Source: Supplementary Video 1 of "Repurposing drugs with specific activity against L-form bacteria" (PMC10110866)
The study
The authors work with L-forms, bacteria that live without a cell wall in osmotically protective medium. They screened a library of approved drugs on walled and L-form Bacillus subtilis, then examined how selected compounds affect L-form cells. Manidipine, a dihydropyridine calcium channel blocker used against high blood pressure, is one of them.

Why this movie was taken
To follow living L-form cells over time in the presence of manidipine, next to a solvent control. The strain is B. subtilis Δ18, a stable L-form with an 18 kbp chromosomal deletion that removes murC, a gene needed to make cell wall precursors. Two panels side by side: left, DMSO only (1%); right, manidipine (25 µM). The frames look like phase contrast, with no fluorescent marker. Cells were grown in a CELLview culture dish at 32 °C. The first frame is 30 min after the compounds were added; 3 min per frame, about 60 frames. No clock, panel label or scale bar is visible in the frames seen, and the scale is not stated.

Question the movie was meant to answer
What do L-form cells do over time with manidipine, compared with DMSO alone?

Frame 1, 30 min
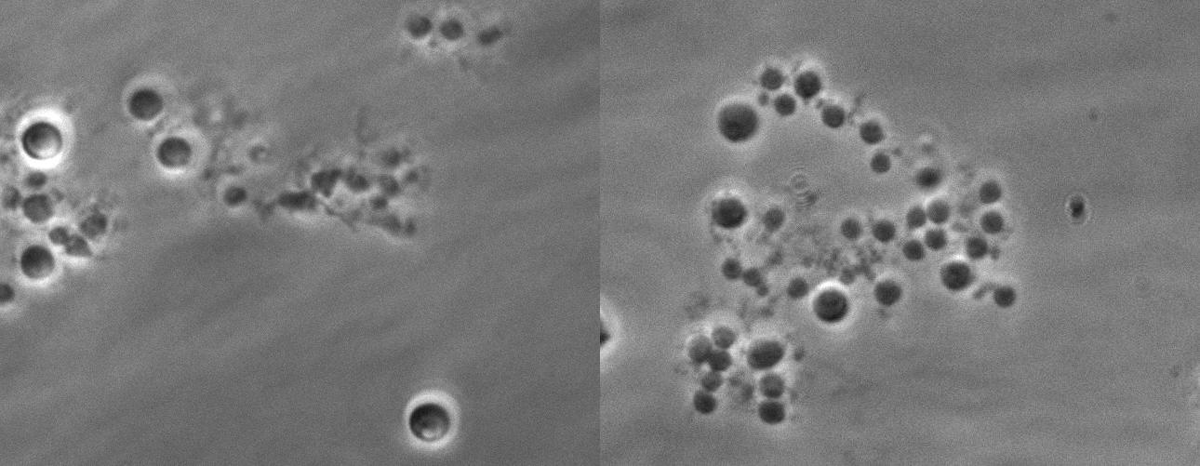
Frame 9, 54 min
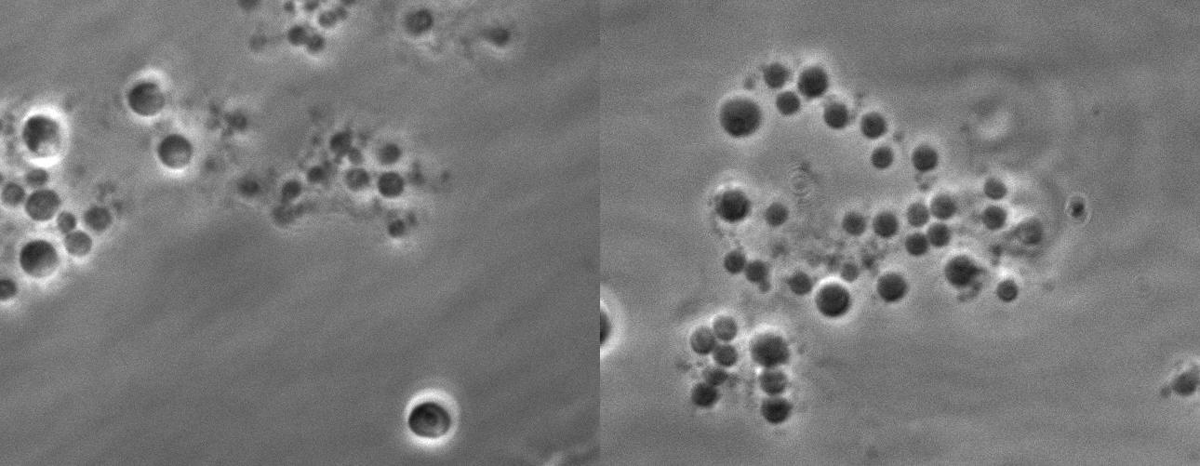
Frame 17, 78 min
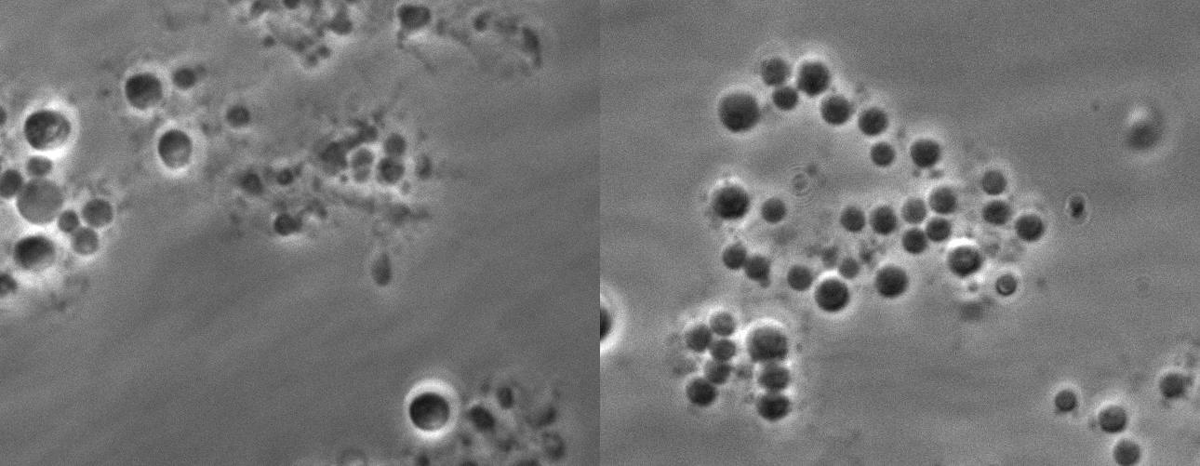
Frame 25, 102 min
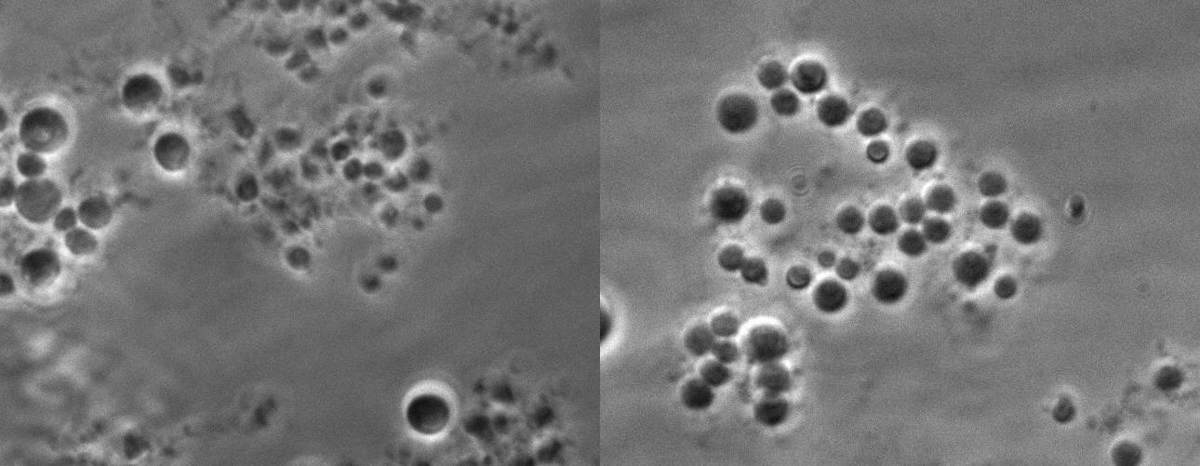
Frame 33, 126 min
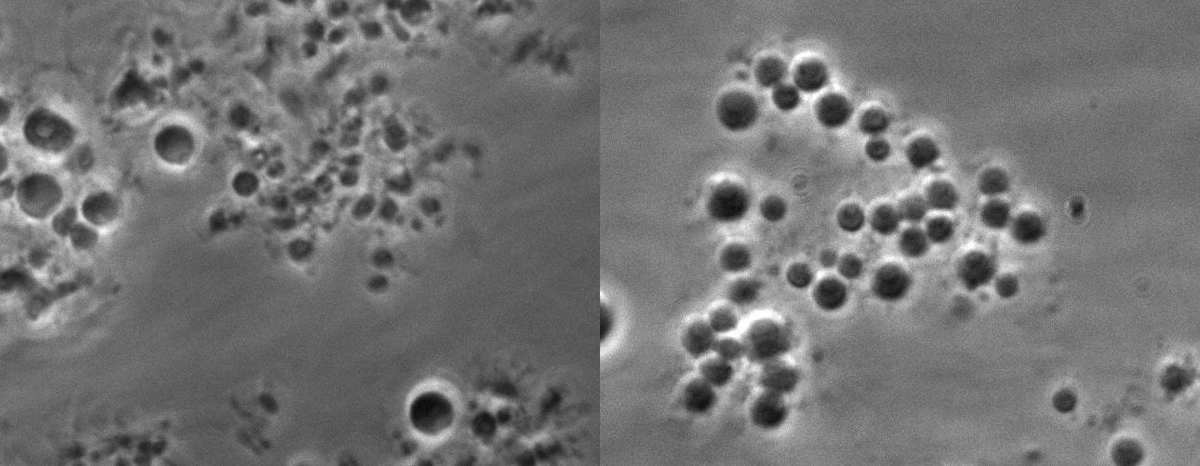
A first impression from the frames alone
Neighbouring drug-treated cells converge in size: a small one roughly doubles its width while a large one stays the same or narrows slightly. Seen by eye in the close-up: the small cell goes from a fraction of its large neighbour's width at 30 min to nearly the same width by about 171 min. The large cell does not widen and its strong halo weakens. Both share the same place and medium, so a field-wide focus or osmotic change does not easily explain opposite behaviour. Inference: growth may depend on surface-to-volume ratio, with large spheres limited by uptake or energy. Transfer of material or slow leakage from the large cell is also possible. This suggests a size ceiling in cells that cannot divide.

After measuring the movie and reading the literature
Small cell grows beside a stalled large one
In one drug-treated field a small wall-less bacterium grows at an ordinary rate beside a large one that barely changes, so their sizes become similar, but other large cells keep growing and one field cannot say why this one does not.

B. subtilis L-forms in manidipine stop dividing and swell. The first reader saw a small sphere catch up with a large, bright-haloed neighbour and suggested a size ceiling.

What could not be tested comes first: there is one field, no second movie, no viability marker, no z-stack and no dry mass. One result leans against me. Of drug-treated cells starting at 27 px or more, 2 of 6 are stalled against 2 of 27 smaller cells (p=0.14), and the larger group's relative volume growth is lower (0.33 versus 0.50 per h, p=0.07). The two small stalled cells are themselves crowded or poorly tracked at the start.

The catch-up is real in this pair. The small cell widens from 16.7 to 26.1 px and the large narrows from 33.7 to 32.5 px between frames 3-7 and 38-42; the ratio climbs from 0.50 to 0.81, then to 0.95 in blurred late frames. A threshold measure agrees in direction, with a smaller gain (1.56-fold). Debris and another large cell stay constant. The halo fades only on the side facing the neighbours, probably optical overlap.

The ceiling is not supported. Four of six large drug-treated cells grow, and three of them pass the stalled cell's size. Across 33 cells growth shows no trend with starting size (widening rho 0.20, p=0.27; relative volume rate rho -0.09, p=0.63), though large cells are few. Growers do not clearly slow as they enlarge: 15 of 28 do, near chance. Sizes spread, from 3.2 to 4.5 px SD among growers, and pairs more than 10 px apart converge about half the time; near-contact pairs converge 3 of 3, too few to weigh. In DMSO, 3 of 3 cleanly tracked cells of 33-39 px enlarge; two more deform and are lost.

Transfer could supply at most about 30% of the small cell's gain, and its rate is ordinary, 13th of 32.

Best reading (about 0.75): a non-growing large cell happens to lie beside an ordinary grower. Seen: the two curves. Untested: why the large cell does not grow. Manidipine cannot be blamed from 2 of 6 versus 0 of 3.

The source paper reports enlargement with blocked division, a wide end-point spread of about 1 to 9 um, and a suspected killed subset, without single-cell curves in the passages read. Slower L-form growth at greater channel width (PMC7434903) and a size plateau in E. faecalis protoplasts (PMC7590531) are known; this pair demonstrates neither. It is a true but ordinary instance of growth variation.

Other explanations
1. Size ceiling or surface-to-volume limit: about 0.12. For: the two non-growing large cells, and the p=0.07 and p=0.14 leanings. Against: 4 of 6 large cells grow; no slowing in growers; no overall trend.
2. Transfer from large to small: about 0.05. For: close neighbours, slight narrowing, 3 of 3 near-contact pairs converge. Against: by frames 38-42 the large sphere loses about 2,030 px3 while the small gains about 6,900; by 46-50 about 3,170 versus 11,900, so at most about 30% of the gain. A fitted gap of 4-7.5 px remains. No tracer, so a minor share is not excluded.
3. Small cell out of its widest plane at the start, or defocus: about 0.05. For: single plane, late frames blurred. Against: steady growth over 40 frames, flat references, two edge measures.
Reasons for the large cell's state, compatible with the main reading and not separable: slow leakage or water loss (its interior darkens 52.6 to 44 grey levels before defocus, which gives no sign of lost contents); prior damage or dormancy; or manidipine. Static large cells: 2 of 6 with drug, 0 of 3 with clean tracks in DMSO, too few to attribute to the drug.

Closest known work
Nearest: PMC10110866 (source; passages and Figure 3 opened). Same drug, strain and enlargement, wide end-point size scatter. Left as new: only single-cell curves for one field.
PMC7434903 (passages opened): B. subtilis L-forms in channels; length doubling time is 5-15% longer in wider channels, with area/volume discussed. Same physical idea as the reader's; differs in confinement and absence of drug.
PMC7590531 (passages opened): non-dividing E. faecalis protoplasts stop enlarging at 120 h; novobiocin given before vacuoles form limits them to 6 um. A real plateau, but another species and populations over days.
PMC7264237 (passages opened): enlargement accompanied by vacuoles in E. faecalis and L. amnigena; no neighbour effect in the passages read.
PMC4510147 (passages opened): wall-less growth limited by oxidative damage; a lead only for why a cell may stop.

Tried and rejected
Size dependence over 33 cells: not detected; large-versus-small group test leans towards slower relative growth in large cells (p=0.07, 6 cells). Within-cell slowing: 15 of 28, no effect. Pair convergence beyond 10 px: at chance. Narrowing of the size spread: absent, growers' SD rises 3.2 to 4.5 px, CV 0.14 throughout. Volume budget for transfer: covers at most about 30%. Global drift or focus: excluded to about frame 42. Corrected on rechecking: my earlier count of five enlarging DMSO cells; overlays show only three clean tracks, the other two cells deform. Tracks 21, 37, 41 and 'iso2' jumped and were not used; no. 4 misfits around frame 17 and recovers. A check failed with a script error.

